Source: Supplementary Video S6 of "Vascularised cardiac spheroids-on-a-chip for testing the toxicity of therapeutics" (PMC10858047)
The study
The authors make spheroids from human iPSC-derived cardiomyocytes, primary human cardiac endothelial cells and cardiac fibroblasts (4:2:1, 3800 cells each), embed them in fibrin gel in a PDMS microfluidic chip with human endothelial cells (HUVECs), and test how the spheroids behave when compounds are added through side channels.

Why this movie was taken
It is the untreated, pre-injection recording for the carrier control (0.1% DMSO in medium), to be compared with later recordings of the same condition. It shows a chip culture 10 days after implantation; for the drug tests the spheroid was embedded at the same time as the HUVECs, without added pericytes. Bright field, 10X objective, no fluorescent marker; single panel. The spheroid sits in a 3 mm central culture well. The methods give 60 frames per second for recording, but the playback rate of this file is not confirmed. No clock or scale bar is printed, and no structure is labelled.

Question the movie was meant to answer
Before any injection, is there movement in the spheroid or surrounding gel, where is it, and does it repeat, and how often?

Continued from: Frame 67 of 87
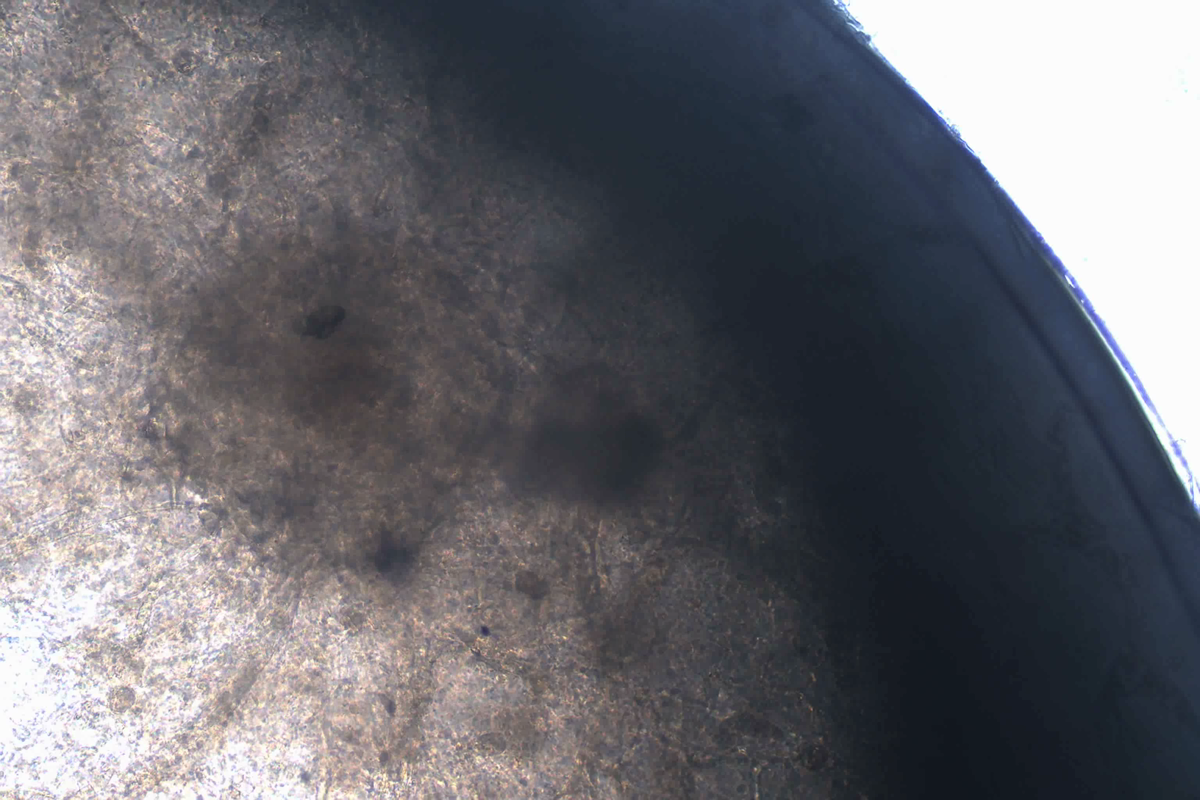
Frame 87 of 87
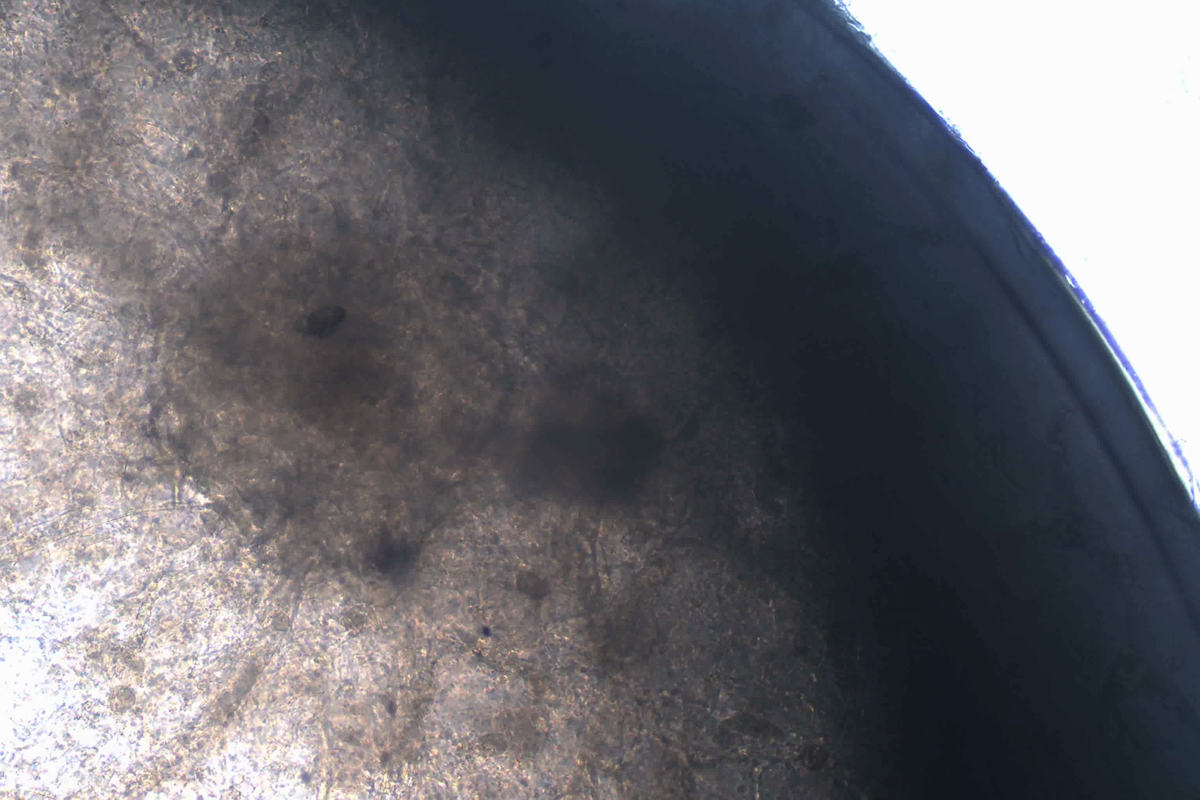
The spheroid ends the recording relaxed, having beaten three more times, at frames 72, 78 to 79 and 84. After the last contraction the gel moves back out and the gap on the outer flank reopens by the current frame, so the cells can still release tension and the matrix can still recoil. The resting position nearly matches that before the contraction, again without net compaction.

Counting the contraction already under way in frame 1, about 15 beats occur in 87 frames, one every six frames on average, with no trend toward slowing or weakening. The pull reaches across much of the spheroid and into the adjoining gel, while more distant gel and the compact dark body hardly move.

The baseline is therefore regular, synchronous, low-amplitude beating of a tissue still excitable and contractile on day 10. Beats per minute cannot be given without the true frame rate, and calcium and voltage are inferred rather than seen. Nothing here tests the later DMSO response.

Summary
The spheroid beats throughout. Cardiomyocytes in such tissue generally shorten when depolarisation raises calcium, and matrix recoil restores them as calcium is cleared; this movie shows only the displacement. Frame 1 catches the tissue contracted, frame 2 shows it recoiling, and 14 further contractions follow, about six frames apart, before it ends relaxed. In each beat most of the surrounding gel is drawn toward the spheroid, tissue in its outer flank, away from the well wall, moves to meet it, and a bright gap between border strands narrows. The excursion is under about 1% of the spheroid's width. Border, border clump and gel particle move together within the sampling, while the compact dark body and more distant gel hardly move. The movement keeps its size and relaxed position, so the tissue shows no fatigue, contracture or net compaction. Its pattern is that of coupled cells pulling on an elastic matrix.

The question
Yes: before injection there is movement, and it repeats. It is strong at the spheroid's outer flank and opposite flank, involves much of the mass, and extends into the adjoining gel. Contractions fall near frames 1, 6–7, 12, 19, 24, 29–31, 36–37, 42, 49, 54, 59–61, 66–67, 72, 78–79 and 84. Onsets are five to seven frames apart, mean 6.0. At 60 frames per second that would be 10 beats per second, implausible for this tissue, so the file is sampled more coarsely; about one image in four is also a near-repeat. At 0.5 to 2 beats per second the file would hold about 3 to 12 frames per second, but beats per minute cannot be measured. The shared direction and the decay of movement into the gel rule out simple chip shake, and compression or focus alone is unlikely.

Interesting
First, the pull is uneven: much of the gel converges on the outer flank, yet the compact dark body is almost still and a strip on the spheroid's far side moves slightly outward. The dark body may sit where pulls balance, be a non-beating core, or lie out of focus. Confidence in the pattern is high, in the cause low. Calcium imaging with three-dimensional displacement mapping, then troponin staining, would separate these.

Second, the rhythm is steady here but not in the later recordings of this condition: movement repeats about every 12 frames in the 3-minute video and 6 to 7 in the 120-minute one. If the files share a frame rate, beating roughly halved and then largely recovered. This could reflect handling, cooling, DMSO or a two-to-one change in firing; one chip cannot decide, and confidence is low. Timestamped recordings with sham injections and voltage imaging would test it.

Third, movement fades with distance, so the fibrin carries a repeated stretch to any cells growing in it. Confidence in the stretch is high; whether HUVECs sense it is a guess. CD31 staining and blebbistatin, which should abolish the motion, would test whether beating shapes the vessel network.

